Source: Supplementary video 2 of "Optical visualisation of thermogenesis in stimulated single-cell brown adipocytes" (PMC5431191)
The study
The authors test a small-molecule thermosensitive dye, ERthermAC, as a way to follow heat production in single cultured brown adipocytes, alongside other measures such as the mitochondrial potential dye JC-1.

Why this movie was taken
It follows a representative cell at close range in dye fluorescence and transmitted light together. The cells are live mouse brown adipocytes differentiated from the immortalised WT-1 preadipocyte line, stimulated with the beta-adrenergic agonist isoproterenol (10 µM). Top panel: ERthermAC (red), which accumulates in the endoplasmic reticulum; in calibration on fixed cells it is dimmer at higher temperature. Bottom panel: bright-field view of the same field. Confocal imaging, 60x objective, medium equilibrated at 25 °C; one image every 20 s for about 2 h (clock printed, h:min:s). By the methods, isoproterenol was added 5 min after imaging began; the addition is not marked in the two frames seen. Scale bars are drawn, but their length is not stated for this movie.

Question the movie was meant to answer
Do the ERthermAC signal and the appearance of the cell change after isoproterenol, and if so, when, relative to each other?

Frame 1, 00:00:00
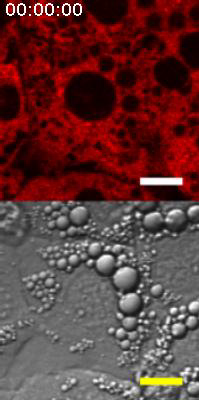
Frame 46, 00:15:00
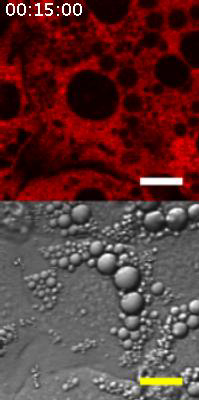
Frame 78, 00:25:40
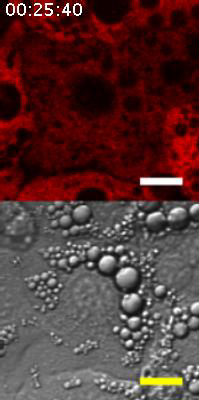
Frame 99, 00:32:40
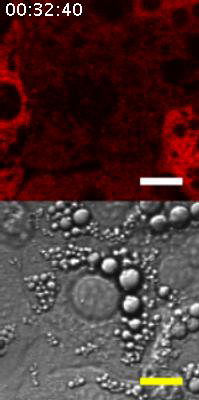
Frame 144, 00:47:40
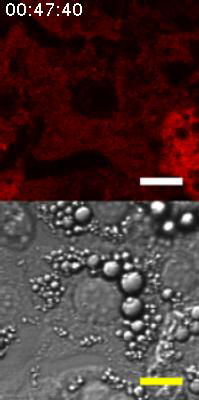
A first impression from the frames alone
Dye contrast collapses as well as brightness: nucleus and droplet gaps nearly vanish while the structures remain in bright field. Seen: before the drop, the nucleus and droplets are crisp dark holes. By 27:20–34:00 their edges blur and they nearly match the cytoplasm, although the nucleus and droplets are sharp in bright field. The nuclear gap returns with the rebound, but the droplet gaps never regain their crispness. Inference: uniform warming should scale the ER signal and leave a similar pattern, apart from detector offset and scattered light. Loss of pattern suggests that dye left the ER for cytosol, droplets or nucleoplasm, that ER structure broke up, or that the dye's focal section shifted. This could separate heating from redistribution using data already recorded.

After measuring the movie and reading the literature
Nucleus's dark hole shrinks as dye dims
In one stimulated brown fat cell, the dark hole left by its nucleus in a heat-sensing dye closed from the edge inward and then reopened while the dye dimmed, which plain dimming cannot do and which suggests, without proving, that the cell changed shape under a fixed focal plane.

What cannot be tested comes first: there is no z-stack and no second label in the same cell, so the cause below is inferred.

Brown adipocytes answer isoproterenol one by one. The central cell does so at about 24 min, and the first reader noticed that the ER dye loses its pattern as well as its brightness. The pixels agree. Cytoplasm falls from about 135 to 33 units and recovers to about 60, while the nucleus stays at 15-21. Neighbours that have not yet responded keep their signal.

A falling signal over a fixed background weakens contrast in any case, so I measured the radius of the nuclear hole at half contrast. It shrinks from 26 to 11 px, closing from its rim while the centre stays dark, then reopens to 22-23. Frames dimmed artificially to 15% still gave 25-26 px. In bright field the nuclear outline does fall, from 24 to 20 px, but it is 22-23 px when the dye hole is 11-14. Bright-field droplet contrast changes along with the dye, both reaching their extreme at frame 96.

Dye leaking into the nucleoplasm should lift the whole nucleus, centre included; it does not. The simplest reading is that the cell changes shape, so that the section cuts nearer the ends of nucleus and droplets. In video 7, one cell carrying an ER-lumen protein shows 4 of 4 measured holes shrinking or filling, although its fluorescence rises; its ER also turns granular, so remodelling is mixed in, and its nuclear holes do not reopen. In video 1, 15 of 21 responder holes lost contrast against 5 of 18 controls, but only 5 of 9 large holes clearly narrowed, and the main movie's right nucleus narrowed without reopening. Hole closure is therefore not shown to be general. A small rise of dye in droplets remains possible.

The authors noted 'thinning' at the same moment and printed these frames, but plotted only cytoplasm. They set morphology aside because ER-Tracker Green was unchanged on average, although some cells in that figure brighten and Fig S16C shows the ER pattern collapsing. Under FCCP the dye dims while many holes remain visible, so dimming need not come from geometry. ER fragmentation on activation is known in this line, and the focus dependence of intensity thermometers is recognised.

The observation is real. Of the reader's proposals, section shift fits best, ER remodelling probably adds, and leakage into the nucleus is unlikely. Nothing here refutes heating; an unknown share of the signal change in this cell, most plausibly the dip and rebound, may be geometric.

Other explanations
1. Dye leaves the ER for nucleoplasm (about 7%). For: nuclear disc mean rises to 20.8 at f97. Against: rise of 4 units while cytoplasm loses 100; gradient persists inside the nucleus and the centre does not rise; it reverses; an ER-lumen protein gives the same pattern.
2. Dye enters droplets (about 15% as a minor contributor). For: droplet centres rise by up to about a third and stay up. Against: droplet holes fill for a protein that should not enter lipid (established knowledge). Not excluded.
3. ER remodelling or fragmentation (about 55% as a contributor, 15% as the main cause). For: granular ER in video 7; ER fragmentation reported in this cell line. Against: does not readily close a smooth hole and then reopen it.
4. Nuclear shrinkage alone (about 8%). For: bright-field outline 24 to 20 px. Against: far less than 26 to 11, and the hole reopens to 22-23 while the outline stays small.
5. Uniform heating plus offset as the whole cause of contrast loss (under 5%). Against: a check simulation. Heating as a cause of the dimming itself is not tested.
6. Stage drift or compression (under 5%). Against: stable neighbours, cell-by-cell timing.

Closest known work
Nearest: PMC5518710 (passages opened): same WT-1 line, isoproterenol and ER-pHluorin; ER fragmentation and mitochondrial fission and swelling at activation. Differs: no thermometer dye; passages read do not mention hole closure or a section shift.
PMC5431191 (source, opened): thinning coincident with the dye drop, not quantified and judged unlikely to matter.
PMC9434161 (passages opened): lifetime thermometers in brown adipocytes, said to be independent of probe concentration and focus drift; ER probe lifetime 1.90 to 1.87 ns. No reanalysis of ERthermAC movies.
PMC4204065, PMC5635136, PMC3983686: search abstracts only, not opened.
Left as new: the measured closing and reopening of the nuclear hole through the ERthermAC drop in one cell, and its counterpart in the paper's ER-pHluorin cell.

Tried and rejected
Offset-only and compression explanations: rejected by simulated dimming. In-plane blur: rejected by the unchanged nuclear centre. Drift and bleaching: rejected by stable neighbours. My first statement that the bright-field nucleus does not shrink was wrong when measured (24 to 20 px) and is withdrawn. Automated hole radius in video 1 does not separate groups, and hole identity there is unknown, so it is not used as proof. Searches found no critique of this movie among titles and openings returned; not proof of absence.

